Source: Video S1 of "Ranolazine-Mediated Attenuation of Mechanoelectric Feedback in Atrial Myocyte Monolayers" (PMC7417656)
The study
The authors grow confluent monolayers of HL-1 cells (a mouse atrial myocyte line), which are spontaneously active, in flexible silicone wells. They stretch the wells to 110% of resting length along the horizontal axis and use optical mapping to study activation patterns, with and without the drug ranolazine.

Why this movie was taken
It shows representative cultures under control conditions (no drug). Cells are loaded with the calcium dye rhod-2; calcium transients stand in for action potentials. Top row: normalized calcium signal (green, presumably brighter when calcium is higher). Bottom row: the matching phase maps, where colour gives the phase of each pixel's activation cycle. Left column: basal, before stretch; right column: during stretch. The panels carry no labels; this layout follows the matching figure. Each panel covers about 2 cm x 2 cm. Recordings were made at 100 frames/s for 15 s; the movie's playback rate and the time covered are not stated.

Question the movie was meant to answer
How do activation patterns across the monolayer compare between the basal and stretched situations without drug?

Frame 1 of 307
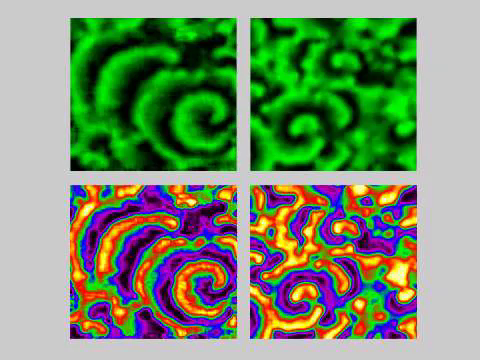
HL-1 atrial myocytes form an electrically coupled sheet. In such cells, an action potential opens L-type calcium channels, calcium entry triggers further release from the sarcoplasmic reticulum, and current through connexin gap junctions excites the next cells; each cell then stays refractory while it repolarizes and clears calcium. Rhod-2 reports this calcium rise, so a bright band marks recently activated cells and the dark band beside it cells back near resting calcium. If a wavefront breaks, its free end can curl around recovering tissue and re-excite it indefinitely, as a rotor. The experiment asks whether 10% stretch, which could act through mechanosensitive channels, altered calcium or sodium handling, or changed coupling, reorganizes this activity.

Before stretch, the monolayer already appears to be in re-entry: one spiral winds through more than a full turn around a core, its outer arms spanning much of the culture, with smaller irregular patches at the margins. During stretch, the cells carry a tighter curl, a second hooked wave and many short fragments, and the phase map breaks into small islands. Several phases converge near the curled tips, as expected at rotor cores. Wavelength, conduction velocity times activation cycle length, looks shorter there. A single frame cannot show rotation, rate or stability.

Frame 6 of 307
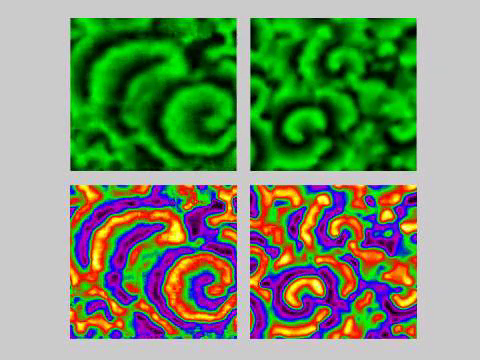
The basal monolayer is re-exciting itself: the spiral arm advances outward as each newly activated ring of myocytes passes current to recovered neighbours, while its inner tip extends clockwise around the core. This supports the earlier reading of a rotor, although the interval covers only part of a turn. Farther out, propagation is less uniform. The middle arm loses calcium signal and sharp phase structure along its left side, while its upper part joins the free end of the outermost arm. Cells there probably activated weakly or failed to activate because they were incompletely recovered or poorly coupled, although normal calcium decline behind the front could contribute.

In the stretched monolayer, the lower curl broadens into a larger crescent and the upper wave curls more tightly, fitting two simultaneous re-entrant sources, though neither completes a turn. Other fragments change shape without a shared direction, so no single source yet organizes the sheet.

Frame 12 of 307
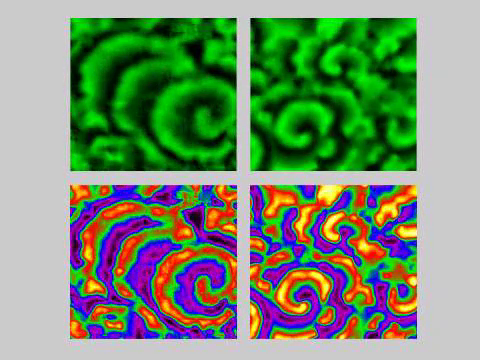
In the basal sheet the rotor keeps driving its surroundings: the inner tip re-excites recovering myocytes clockwise around the core while the arm moves outward. The weakened middle arm regains a continuous calcium and phase band, and its upper end now carries the segment that had joined the outer arm. This argues against lasting block. Probably conduction there was slow or calcium release small, and recovering cells let the next front pass. The outer arm has separated from that segment.

The stretched cells now give clearer evidence of multiple re-entry. The lower crescent lengthens counterclockwise and its tip hooks inward, forming a small spiral; the upper wave also extends counterclockwise around its own core. A third hook at the right margin may be another source or just a front bending around less excitable cells. Between them, short fronts meet and fragment, probably because refractory tails limit each source's territory. No rotor has completed a turn, so their rates cannot yet be compared.

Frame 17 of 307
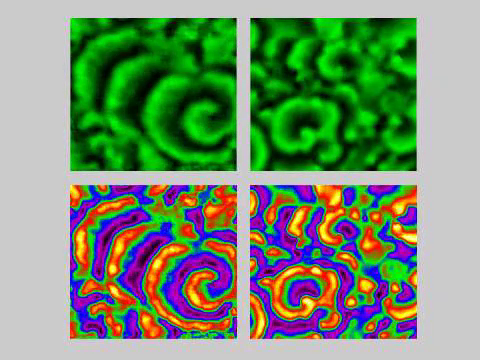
The basal rotor keeps driving the sheet: its inner tip curls clockwise into recovering myocytes near the core, and the wave behind it thickens and spreads outward. Conduction is not equally secure everywhere, though. Where the main arm nears the upper margin it loses its continuous phase band and a notch of low calcium splits it, beside a pocket of cells that had been near resting calcium and is now shrinking. Those cells probably conduct slowly or recover late; collision with irregular margin activity would look similar.

In the stretched sheet, the lower wave expands into a nearly closed loop as its tip advances counterclockwise along the bottom, while its outer arm merges with a previously separate fragment. The upper rotor holds its position, with successive curved fronts lined up to its left, which supports a repeating source. Toward the right, fronts still shrink into islands, probably extinguished by collisions and refractory tissue. The hook at the right margin persists, without proving rotation.

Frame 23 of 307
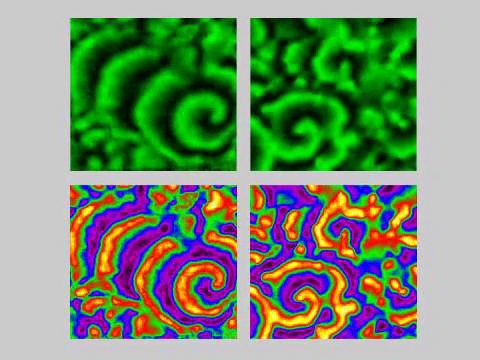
The basal rotor sustains itself: its inner tip curls clockwise over the top of the core and starts down the other side, exciting myocytes that have returned toward resting calcium. The arms march outward, the outermost into the left margin. The break in the main arm near the upper margin widens instead of healing, so conduction there remains insecure, although distal waves continue.

In the stretched sheet, the lower loop opens on its left side. Its lower limb meets the wave from the left margin, while a new tip coils counterclockwise inside the detached outer arc, strengthening the case for re-entry. The upper wave enlarges, runs along the bottom of its core and sends a tip up into it, much as the lower one did earlier, so two sources probably coexist out of step. Toward the right, weak, diffuse calcium gives no coherent front, so phase is less reliable there. The right-margin hook has moved outward as a short band, and fresh activation appears inside its old curve. A small clockwise rotor that sheds one wave and starts the next would do this, but a full turn has not yet been seen.

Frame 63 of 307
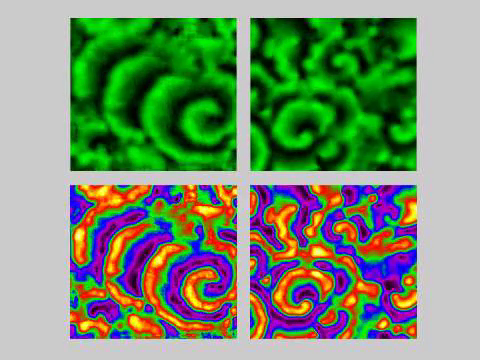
Both sheets now show sustained re-entry. The basal rotor completes nearly two clockwise turns around the same core, so each circuit finds its starting myocytes recovered and sheds another wave outward. Near the upper margin, however, conduction alternates. The main arm crosses intact near frame 40 and goes on to activate the pocket beyond it near frame 52, but it is notched on the turns before and after, at frames 17 and 63. Those cells probably need longer than one rotor cycle to recover, though so few beats cannot exclude chance. The middle arm, by contrast, fades on every turn as it crosses one fixed strip and then re-forms, which suggests small calcium release or weak activation there rather than block.

The stretched lower rotor makes about 1.6 counterclockwise turns around a stable core, while the upper curl makes only about 1.3. The two sources therefore run at different rates and share the sheet without either capturing the other. The right-margin hook also repeats: its front spreads clockwise, leaves as a band and starts again from the same place about 28 frames later, so a third, smaller rotor is likely. All three turn more slowly than the basal rotor, if both panels play at one rate.

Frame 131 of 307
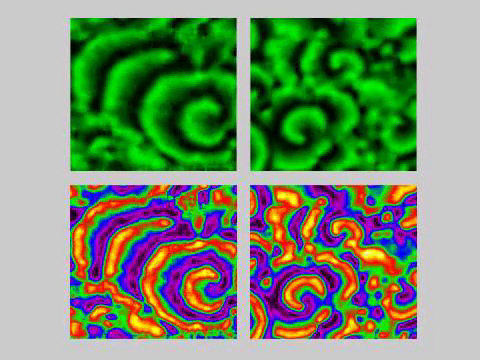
The basal rotor is still anchored: its tip makes three more clockwise turns around the same core, so myocytes there keep recovering in time to be re-excited. Farther out, the upper-margin cells keep answering every second wave. The main arm crosses them intact near frame 85, is notched near frame 107, and crosses as an unbroken calcium and phase band again at frame 131. The pocket beyond fires strongly only about every 45 frames, twice the rotor's cycle. Such regular 2:1 conduction points to cells that recover slowly or receive too little current, and argues against chance collisions with irregular margin activity.

The stretched monolayer keeps its lower and upper counterclockwise rotors, each around a persistent core, so its multiple sources are lasting. The lower one makes about 2.8 turns and the upper only about 2.1, while the basal rotor makes 3.0, so both cycle more slowly than the basal source if the panels play at one rate. The small right-margin rotor makes about 2.4 clockwise turns. Because these rates differ, the fronts meet at a different phase on each lap, which probably explains the changing collisions and fragments between the territories.

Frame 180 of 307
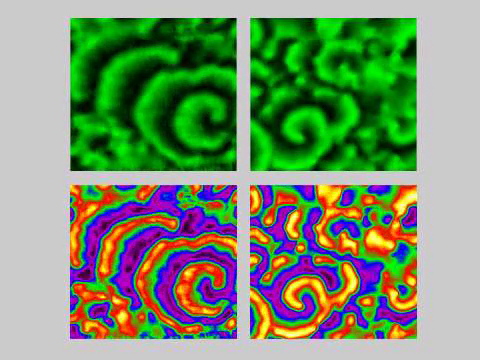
Both sheets keep their established re-entry, which now looks like a stable state rather than a passing one. The basal rotor makes 2.2 more clockwise turns around the same core. The upper-margin cells continue their 2:1 response: the main arm is notched there near frame 152 and crosses as one calcium band near frame 175. The middle arm again weakens and loses its phase band over the same strip before re-forming, then ends freely beside the low-calcium pocket. Distal cells there still conduct with little reserve, probably because coupling or recovery is marginal.

In the stretched sheet, the lower rotor makes 2.0 turns around its core and so falls further behind the basal one, supporting a longer cycle. Its outer arm joins the arc on its right, so it briefly drives a longer continuous front. The upper rotor makes only about 1.6 turns. Its curl becomes a ragged ring by the end, but its core stays in place, so this is a phase of its slower turn rather than breakup. The right-margin rotor makes about 1.8 turns. Fragmentation persists where these territories, each at its own rate, border one another.

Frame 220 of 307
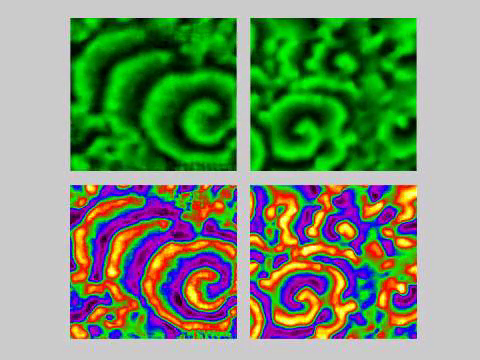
Re-entry persists in both sheets with little change, so these rotors still find excitable myocytes ahead of them on every lap. The basal core hardly moves over about 1.8 more clockwise turns, each lasting 22.5 frames. Its main arm is notched at the upper margin near frame 197 and reaches the right margin intact by frame 220, while the middle and outer arms end freely beside the speckled low-calcium pocket. Block therefore recurs at the same place on every second wave, favouring a local patch of poorly coupled or slowly recovering cells over random wave collisions.

The stretched lower rotor keeps its counterclockwise turn and core but makes only about 1.6 turns, each near 24.7 frames. As its old arm moves outward, the lower right end pinches off into an island, while the next wave forms a nearly complete ring beneath a longer arc. The upper source makes about 1.3 turns and passes from ragged ring to crescent, then to ring and small central spot again. Independent sources still coexist, and fragmentation remains between them.

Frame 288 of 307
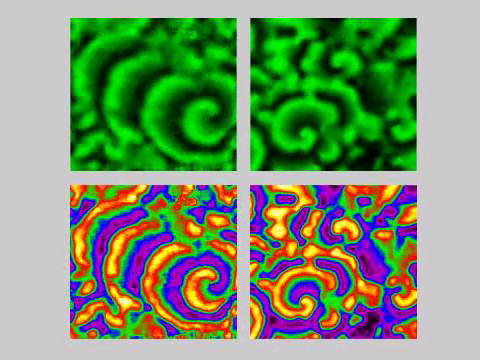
Re-entry persists unchanged at the source while distal conduction in the basal sheet alternates from beat to beat. After three more clockwise turns the basal rotor is back at nearly the same phase and core, so myocytes there still recover within each lap. The main arm is notched at the upper margin near frame 242, crosses intact near frame 264 and is notched again near frame 287; its upper part then touches the middle arm's free end and stops short of a separate fragment at the right margin. The pocket beyond fires fully only near frames 232 and 276. Each conducted wave probably leaves those cells refractory to the next. The middle arm also fades and re-forms on each turn, as before.

The stretched lower rotor makes about 2.8 counterclockwise turns around its core, so its cycle stays about 10% longer than the basal one. The upper rotor makes about 2.1 turns and the right-margin rotor about 2.4, amid fragmented fronts: stretched activity remains divided among sources at different rates, none of them faster than the basal rotor.

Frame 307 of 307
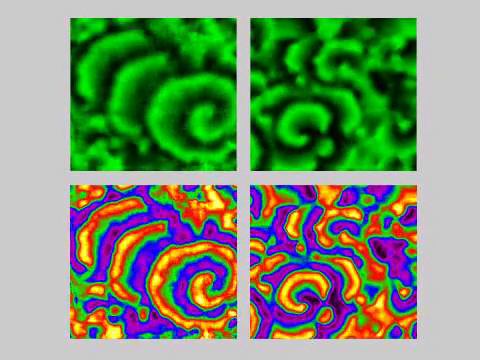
Both monolayers end in the state they began in: self-sustaining re-entry, with one dominant rotor before stretch and several coexisting sources during it. The basal rotor makes most of another clockwise turn around the same core. The wave that stopped short at the upper margin at frame 288 becomes the middle arm, fades over the usual strip to a diffuse calcium signal with almost no phase band, then re-forms. The next wave reaches the right margin intact, continuing the two-beat alternation. Probably each conducted beat leaves the upper-margin cells incompletely recovered for the next.

The stretched lower rotor makes about three quarters of a counterclockwise turn, its new crescent growing inside the older arc and an island separating again at lower right. The upper source opens from crescent to broader curl in a little over half a turn. Stretched activity therefore differs in two ways: its waves are shorter and more fragmented, and its main sources turn more slowly, each at its own rate. One culture cannot show that stretch alone causes this.

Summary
HL-1 myocytes pass current through gap junctions. Each action potential triggers a calcium rise, reported by rhod-2, and then a refractory period. A broken wave can therefore curl around recovering cells and re-excite the sheet without a pacemaker. Both monolayers are in such re-entry from frame 1 to frame 307. Stable rotation around a fixed core is also described in HL1-6 cells (PMC6004038).

Before stretch, one clockwise rotor keeps its core through about 13.6 turns of 22.5 frames and sets the rhythm of about 63% of the field. A wedge of cells near the upper margin answers only every second wave, about every 45 frames, and the lower left corner beats separately.

During stretch, at least three sources share the sheet. A lower counterclockwise rotor turns every 24.7 frames and drives about 28% of the field; an upper counterclockwise rotor turns every 31.8 frames and drives about 25%; a small clockwise one at the right margin turns every 28.3 frames. Each holds its place while short fronts collide and fragment between them. Real times are unknown.

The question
The movie answers this partly. Spatially the contrast is clear: basal activity is dominated by one large rotor, whereas stretched activity is divided among sources with different rates and shorter waves. Both patterns persist, so neither is a passing state. None of the stretched rotors is faster than the basal one; the lower has a cycle about 10% longer and the upper about 40% longer, if both panels play at one rate. The movie cannot show how the pattern changed at stretch onset, whether it reverses, or which mechanism is responsible. One example also cannot separate stretch from spontaneous change or establish how typical the difference is. In the companion movie with ranolazine, one rhythm drives nearly 90% of the stretched field, so stretched sheets need not fragment.

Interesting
1. Basal conduction into the upper wedge is 2:1. The main arm is notched near frames 17, 62, 107, 152, 197, 242 and 287 and intact on every turn between. I am confident of the pattern, not its cause: long refractoriness or weak coupling would both do it. Simultaneous voltage and calcium mapping, with slower pacing, would separate failed excitation from small calcium release.

2. Waves lie about 3.8 mm apart during stretch, against 4.4 mm before. With the longer cycles, apparent conduction is about 20% slower around the lower rotor and 35–40% slower around the upper one. Slower rates alone should rather help conduction, so reduced coupling or sodium-channel availability is a guess worth testing. Confidence is moderate, because spacing varies locally and the scale is approximate. Paced conduction measurements along and across the stretch axis would test it.

3. Different rates persist side by side in the stretched sheet. A faster source normally captures a slower one, so conduction between territories must be poor. Just right of the lower rotor, a patch answers about three of every four beats. Strips along the left and upper edges cycle every 22.8 and 41 frames behind strikingly straight borders. Straight lines suggest a scratch, a well edge or another feature of the preparation, so this division may not come from stretch. Imaging the monolayer's structure along those lines would tell.

